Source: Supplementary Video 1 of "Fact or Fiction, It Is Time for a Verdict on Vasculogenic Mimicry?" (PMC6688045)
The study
The authors review vasculogenic mimicry, the proposed ability of some cancer cells to form fluid-conducting structures without endothelial cells. They add original data on cancer cells grown in Matrigel and discuss which criteria should define the phenomenon in culture and in tumours.

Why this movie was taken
It is a functional test of the structures that cancer cells form in Matrigel. Three labelled panels lie side by side: U87 at day 1 (left), U87 at day 4 (middle) and HEY, an ovarian cancer line, at day 4 (right). Dye is microinjected in each panel. It looks dark in what appears to be green-tinted light microscopy; the paper mentions trypan blue for similar injections, but the dye is not named for this video. No fluorescent reporter is stated for it, so the green should not be read as a marker. No clock or scale bar is visible in the frames checked. Text overlays include the authors' own comments.

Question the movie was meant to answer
Where does the dye go after injection into each type of structure, and does this differ between cell lines and culture days?

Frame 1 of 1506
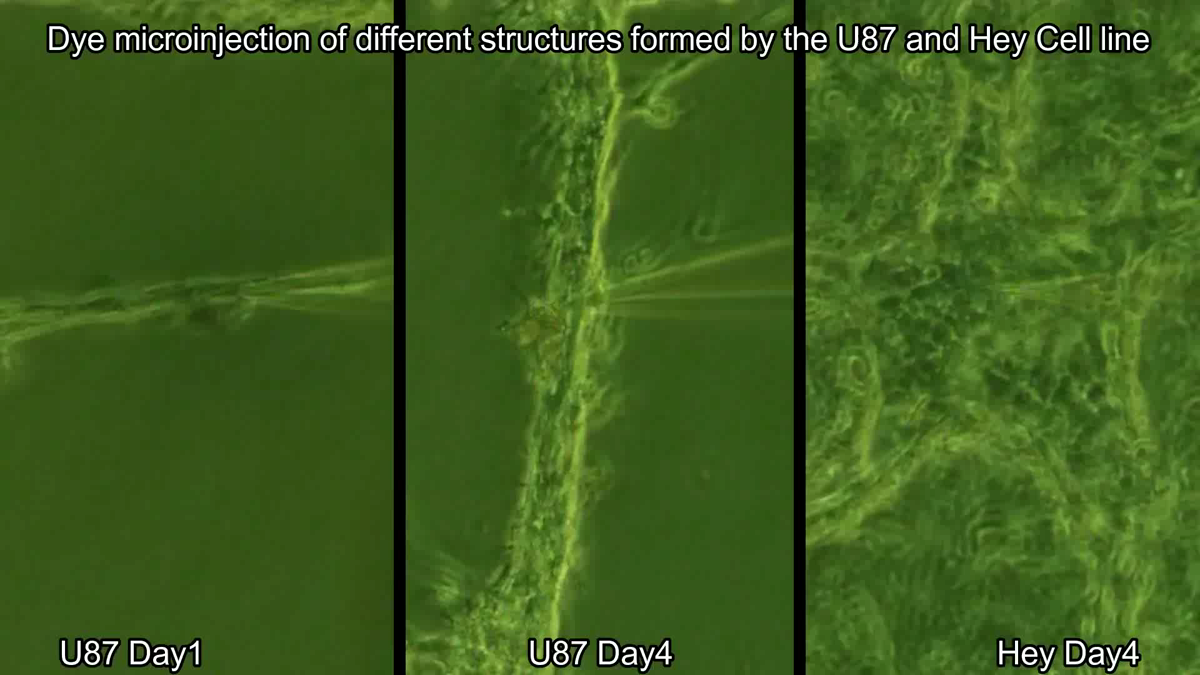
Cancer cells on Matrigel, a gel rich in laminin and collagen IV, have gathered into multicellular structures, and the experiment asks whether any of them is a tube. In other Matrigel cultures, cells grip the matrix through integrins, pull on it with actomyosin and line up along the tensed tracks between clusters. This can yield a branching network that looks vascular yet consists of solid cords, so shape alone cannot show a lumen. Injected dye can: a sealed, continuous cavity should carry it lengthwise, whereas a solid cord should resist it or let it escape into the surroundings.

At day 1, the U87 glioblastoma cells form a slender strand of elongated cells only a few cells across. By day 4, a different U87 structure is a broad, granular column with a bright, smooth edge, probably many more cells packed together; that edge could be a wall or simply refraction at a thick border. HEY cells at day 4 cover most of the field, with thick ridges enclosing cell-filled areas. Pipettes already reach both U87 structures, and a fainter one seems to enter the HEY network. No spreading dye is evident; the small dark patches on the day 1 strand may be cell bodies. Hollowness remains untested.

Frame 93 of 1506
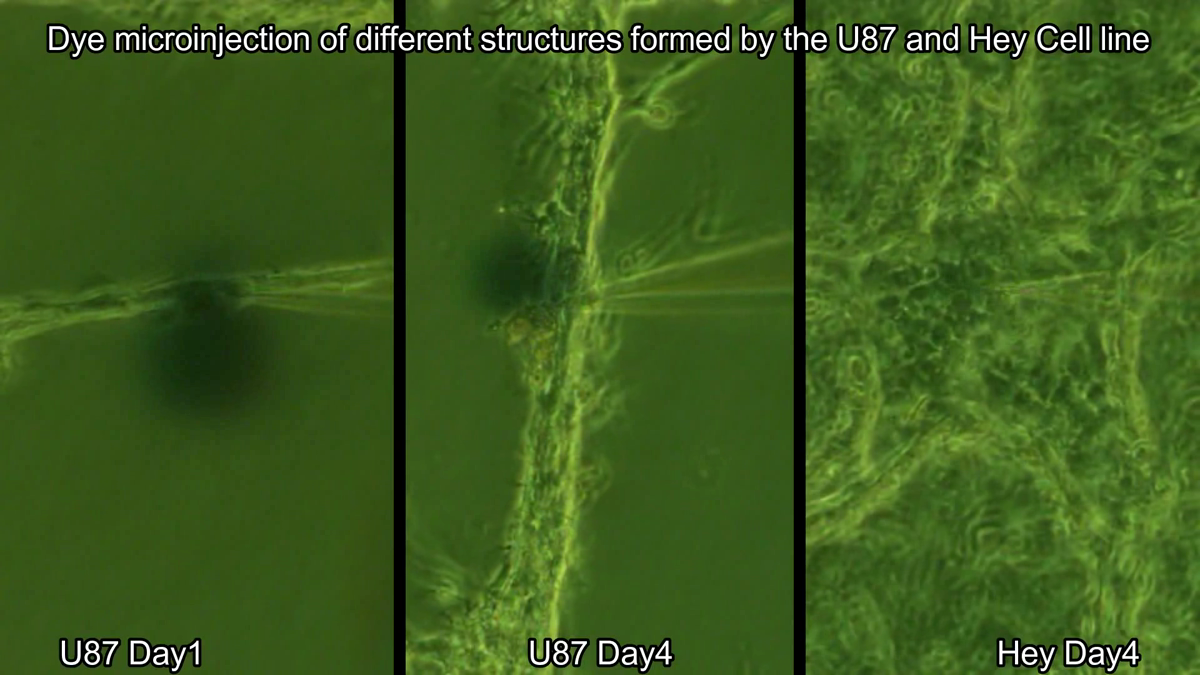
The U87 cells are failing to confine the injected dye in either structure, so neither has yet behaved as a sealed conduit. At day 1 the dye escapes first, abruptly: the patch at the tip darkens, then a rounded, soft-edged cloud swells on one side of the slender strand, with a smaller, fainter lobe across it. Growth then slows, and no dark streak runs along the strand. This fits a solid cord, with pressure driving the dye out and diffusion then probably spreading it through the gel or medium. The dark patch at the release site, which I suggested was a cell body, may instead have been dye at the tip.

Slightly later, the day 4 column lets dye out on the side opposite the pipette, and this cloud is still growing. The pipette's fine tip seems to reach across the column toward a clump of cells beside the exit, so the dye may be released at or near the far surface; gaps between cells or the needle track could also carry it. The bright edge carries no visible dye. HEY cells show no clear dye entry, so their structures remain untested.

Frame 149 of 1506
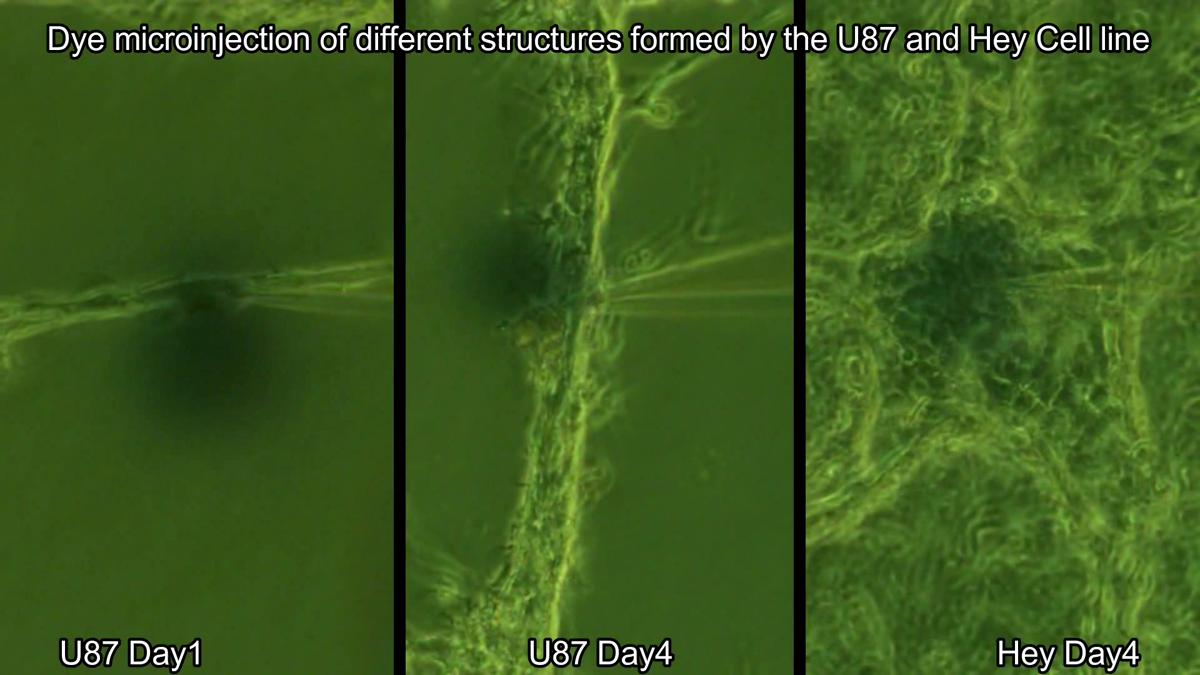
The HEY cells are now holding the injected dye differently from the U87 cells. The dye fills a compact, lobed patch among the cells between the ridges, building up quickly at the pipette tip and then expanding more slowly. Its scalloped border follows cell outlines, unlike the smooth U87 clouds, which suggests that cells or matrix are restricting its spread. The dye probably occupies a local cavity or connected gaps between packed cells, though it could also be pooling above or below the cell layer. It does not visibly run along the ridges, so the vessel-like part of the pattern shows no sign of acting as a conduit. Partial confinement alone does not establish a lumen.

The day 4 U87 column is still leaking for most of this interval: total darkening outside it roughly doubles, so pressure keeps pushing dye out before the cloud begins to thin. Around the day 1 strand, the stained area widens by about two fifths and its edge softens, as expected if diffusion now shares the work with any remaining outflow. Neither structure carries a lengthwise streak, which further weakens the case for an open channel at these injection sites.

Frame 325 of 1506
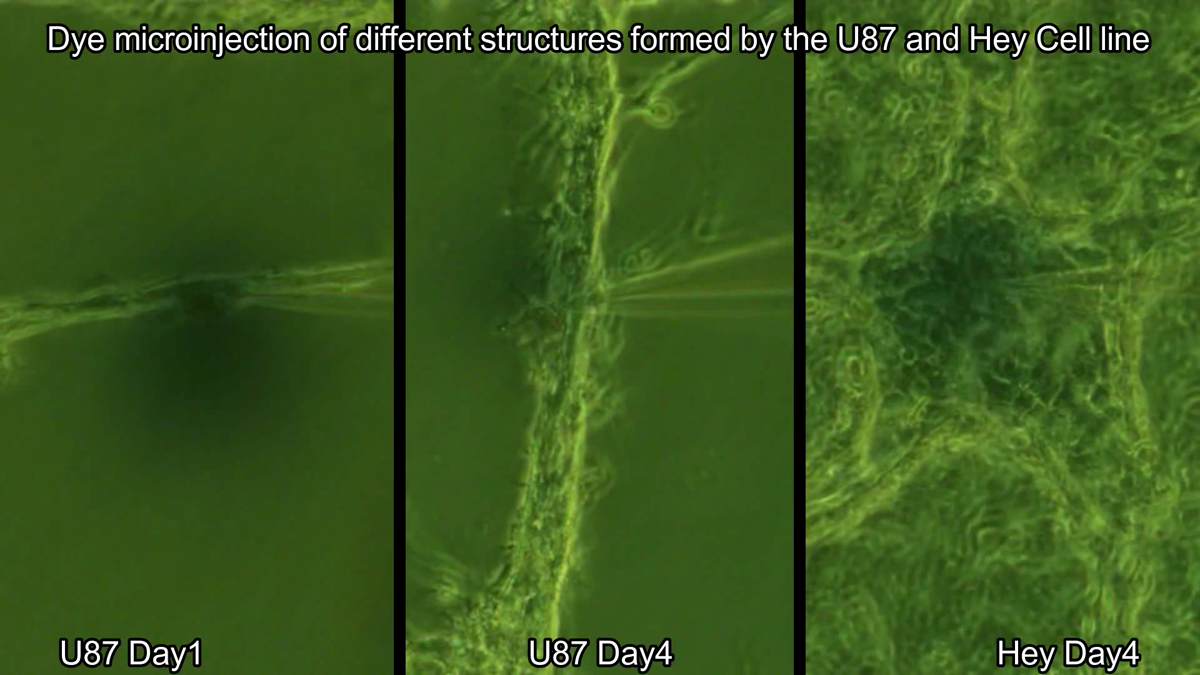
The HEY cells let dye spread, but only within the space between their ridges, and they lose none of it visibly. Their stained area grows by about half, its core stays dark, and the cell layer beyond the lower ridge does not darken at all. The dye therefore reaches a larger connected space than the first patch, probably gaps between packed cells or a broad cavity, rather than sitting in one closed pocket. The pipette probably still feeds it. No dye moves along the ridges.

At day 4, the U87 cloud loses about a third of its peak darkness while broadening, with little change in total darkening. That is what diffusion of a fixed dose into open gel or medium should do. A shadow lingers along the column's border and in the cell clump beside the exit.

At day 1, the cloud widens by more than half on both sides of the strand, which therefore acts as little barrier, yet its centre does not fade. The tip probably still leaks, so fading rates cannot rank how leaky the two U87 structures are.

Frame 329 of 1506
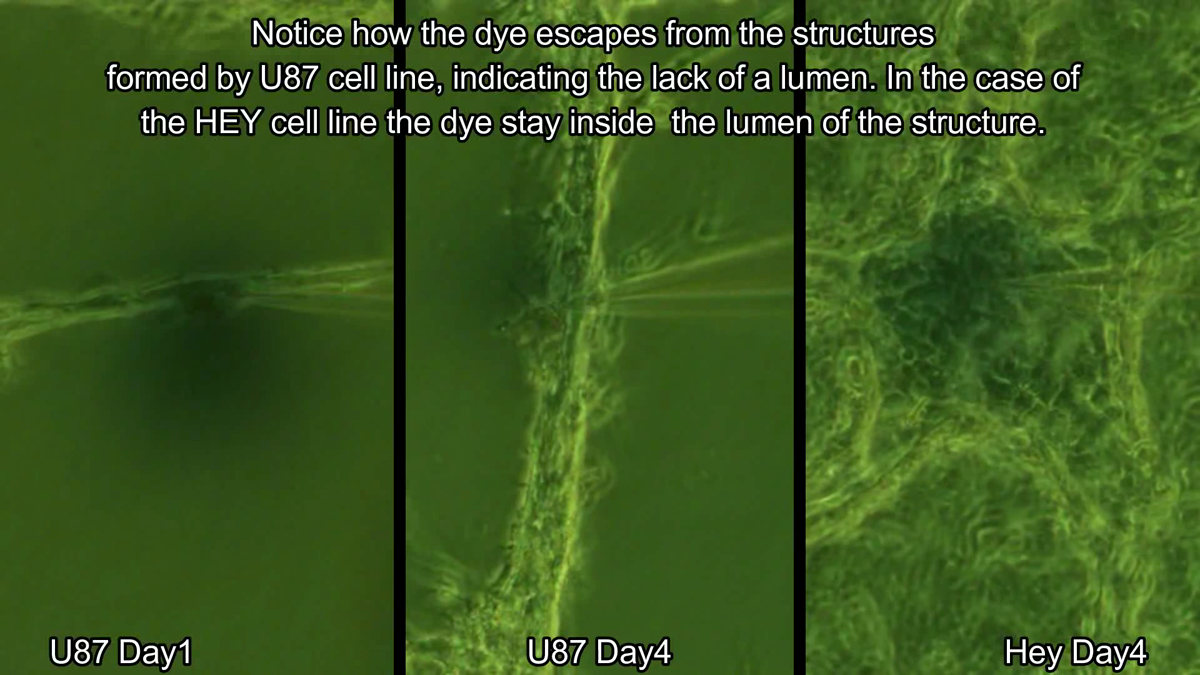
The dye has not visibly moved in any of the three structures, so these few frames add no new biological response. What is new is the authors' verdict: U87 structures leak because they lack a lumen, while HEY cells keep dye inside one.

The U87 clouds outside the strand and column fit that reading, although a missed or punctured cavity could also leak. The HEY claim goes further than the dye shows. Its patch has been creeping outward between the ridges, which demonstrates a connected, bounded space, but gaps between packed cells could provide that as well as a lumen.

I earlier treated the HEY ridges as the would-be conduits, but they might instead be walls around a cavity, so undyed ridges do not rule out a lumen between them. Cross-sections showing a cell-lined space, or dye travelling to a distant site, would separate these possibilities.

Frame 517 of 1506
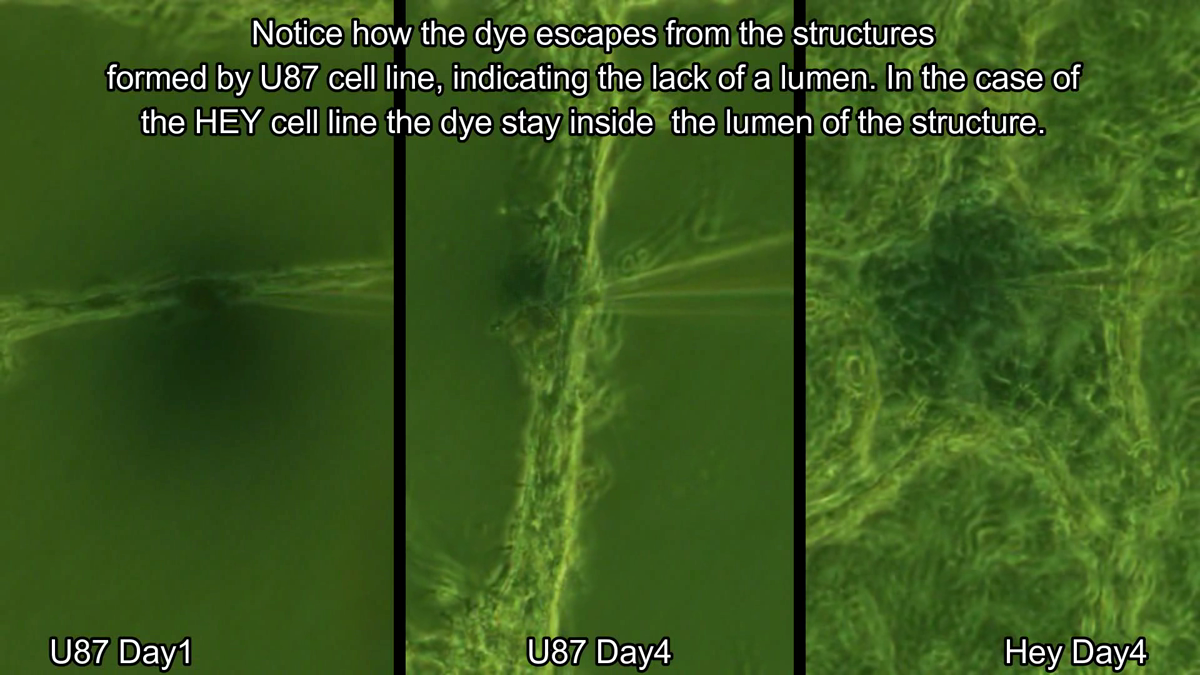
The day 4 U87 column again fails to hold dye. After its first cloud had thinned to a broad shadow, a compact dark spot appears abruptly at the end of this interval, at the border opposite the pipette. Such a sudden return is too fast for diffusion and points to a second pressure pulse. The old shadow remains beneath the new spot, so this is fresh dye rather than a restarted clip. It emerges near the earlier exit and still sends no visible streak along the column, so the cells probably offer a short, low-resistance path across it, through gaps or the needle track. A tip pushed right through would look the same, so a repeat at one site is not independent proof that the column is solid.

Around the day 1 U87 strand, the cloud widens by about a third while its centre stays as dark, so the tip probably keeps leaking as diffusion spreads the dye. The HEY patch also advances, its stained area growing by about a quarter toward the ridges without crossing the lower one. That extends confinement within a shared space, without showing flow to a distant site.

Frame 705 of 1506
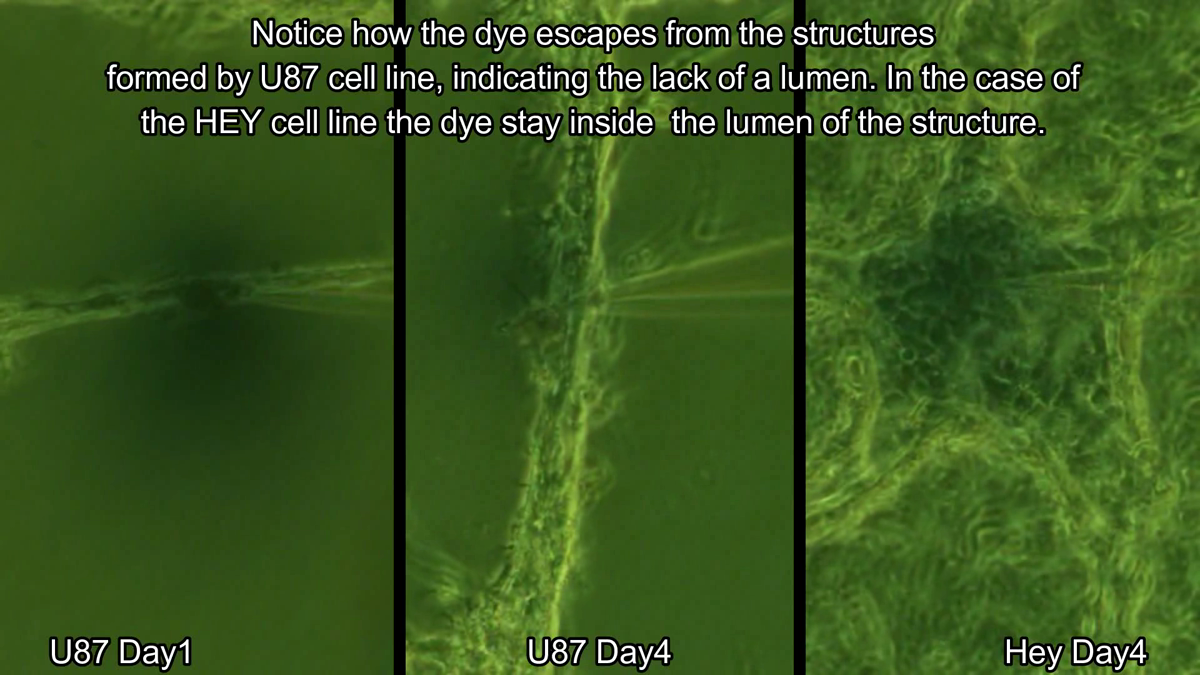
The day 4 U87 column releases a second dye cloud that thins much like the first. The compact spot at its border darkens and widens early in this interval, then steadily fades into a broad shadow. The short push followed by slow thinning fits pressure-driven escape, then diffusion into open gel or medium, with no sign that the column confines the dye. The new dye adds to what the first push left, so the shadow ends wider than before and the pulse counts as a second release, though from the same tip position. Cells in the clump near the exit keep a dark tint, perhaps dye caught in gaps or taken up, but no streak advances along the column.

The day 1 U87 cloud hardly fades at its centre and spreads farther on both sides. Diffusion takes longer to empty a larger deposit, and the tip may still leak, so its persistence need not mean that the strand retains dye. The HEY patch also grows, by roughly an eighth in area, while its core darkens slightly. That points to slow feeding into a bounded space, because the cells beyond the lower ridge stay clear. It reaches no distant site, so conduction remains unshown.

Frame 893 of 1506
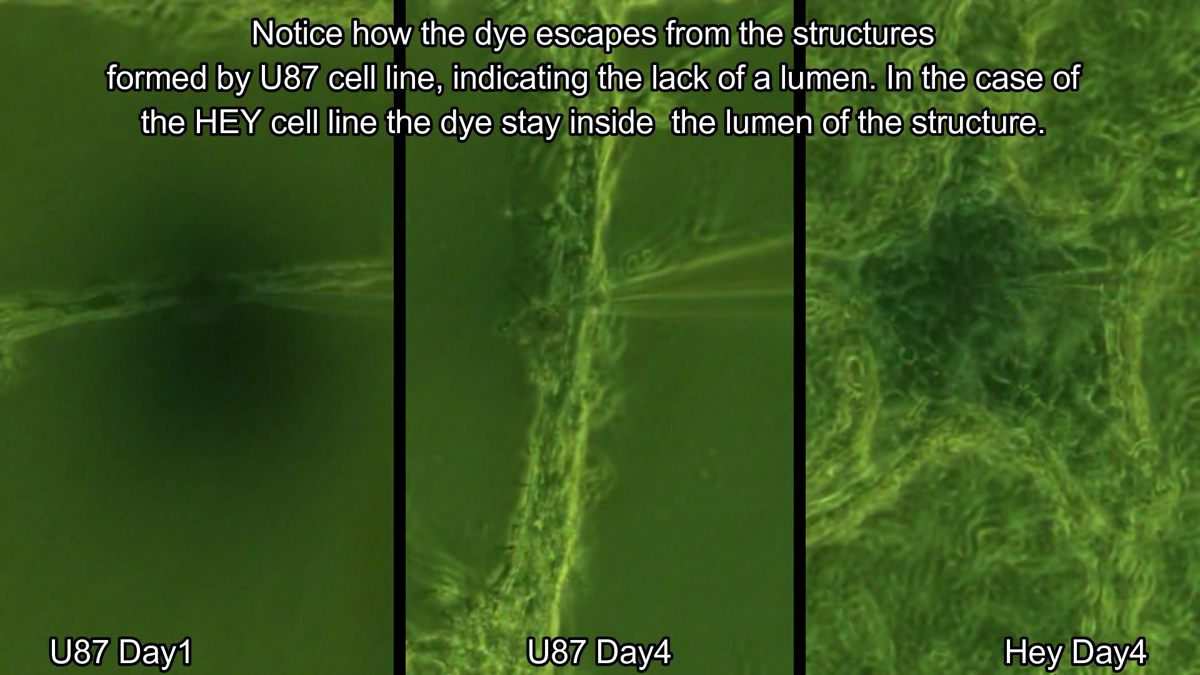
The day 1 U87 strand fails to contain a second push of dye. Early in this interval, compact dark lobes appear on both sides of the strand at the pipette tip. The larger one swells within a few dozen frames, then both soften and broaden more slowly. Pressure probably drives the fast phase, with diffusion taking over afterwards. The new dye adds to the remaining cloud, so this looks like a real second pulse rather than a replay. Renewed dosing can therefore account for this cloud's present darkness.

No streak runs along the strand, as expected if the tightly aligned cells offer no open channel and dye leaks around or between them. The larger lobe lies on the side where the pipette approaches, so the tip may sit beside the strand and miss any cavity.

At day 4, the U87 cloud loses about a fifth of its peak darkness but remains as a broad, dilute shadow, so dye disperses rather than vanishes once injection stops. The HEY patch instead darkens a little and creeps outward by about a tenth in area, still inside the ridges. This is retention with slow filling, but not demonstrated flow to another site.

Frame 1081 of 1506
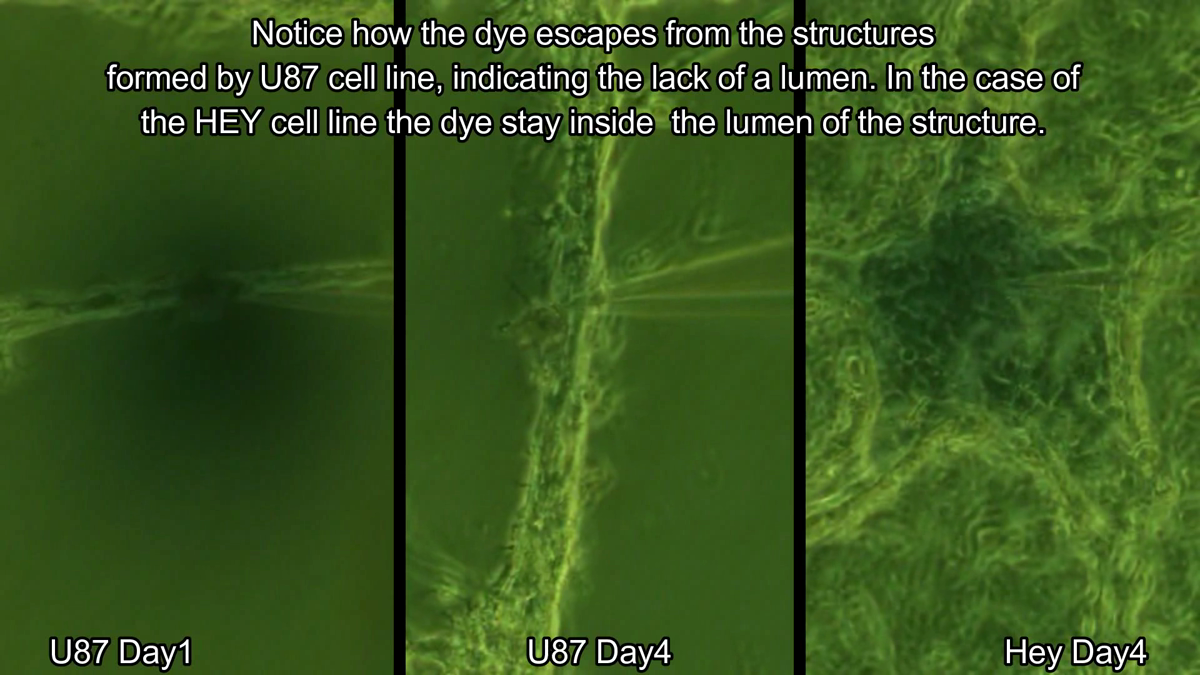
None of the three structures moves dye along its length in this interval, and no new push is evident. The day 1 U87 cloud spreads slightly farther from the strand and its edge blurs, while its centre stays dark. That slow, smooth spread is what diffusion through open gel or medium should produce after the second pulse, although a little continued leakage from the tip could help keep the centre dark.

The day 4 U87 column still has a wide, pale shadow beside it that thins slowly, so its cells do not confine what escaped, and the surroundings dilute it.

The HEY patch darkens slightly and its front gains about another tenth in area, keeping an irregular, cell-bounded outline. Beyond the lower ridge nothing darkens. Because the day 1 cloud also persists, this abrupt limit is better evidence of confinement than darkness alone. Packed cells or a wall probably restrict the dye's exit, while the pipette probably still supplies it. Binding to cells or debris could hold some dye, but would not by itself make the stained region grow. The slow filling does not show that the HEY structure could conduct fluid to a distant site.

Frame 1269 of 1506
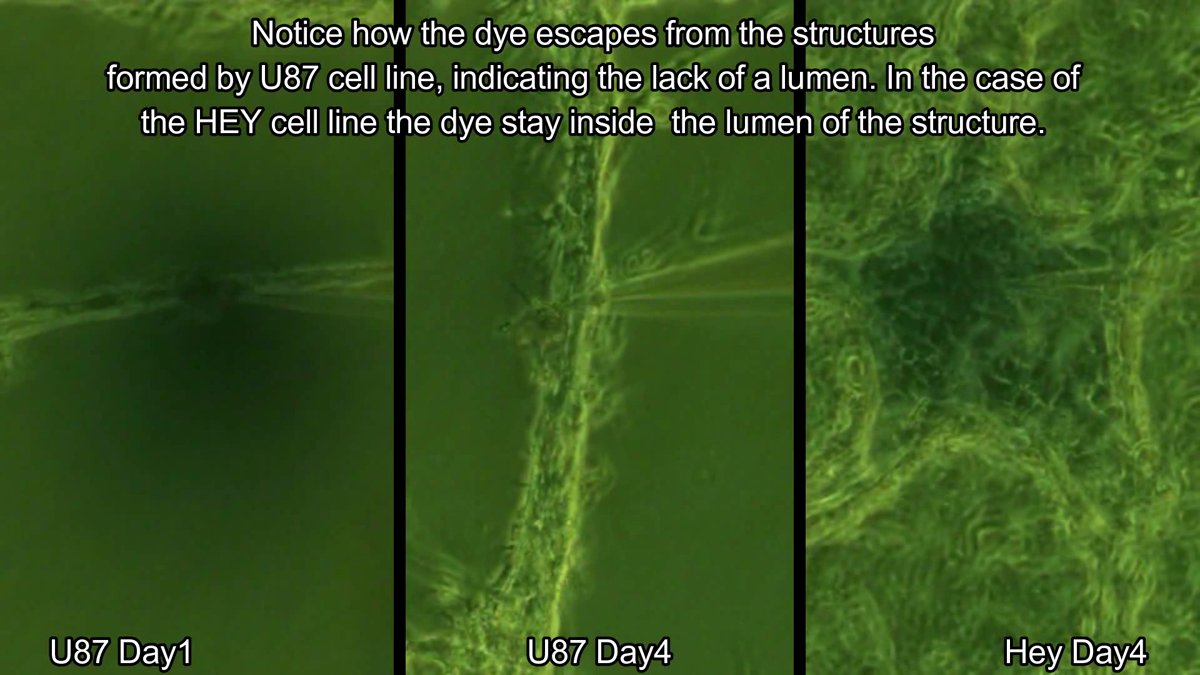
The HEY cells go on filling slowly with dye, while neither U87 structure shows a new injection or lengthwise flow. Around the day 1 U87 strand, the cloud softens a little more across both sides, as expected if these few cells do little to block diffusion. Near the end of the interval that recording stops changing altogether, as if held on its last picture, so its final stillness is not biology. The broad shadow beside the day 4 U87 column thins slightly; small dark specks among its cells do not line up into an advancing streak.

The HEY stained area gains several percent and its core darkens slightly, with dye now close to the bounding ridges. Cell outlines remain visible through it, without obvious conversion into separate, densely stained cell bodies. That fits dye mainly between, above or below cells, although some uptake or binding to matrix remains possible, and the movie does not say whether the cells are living or fixed. It still cannot distinguish a true lumen from connected gaps.

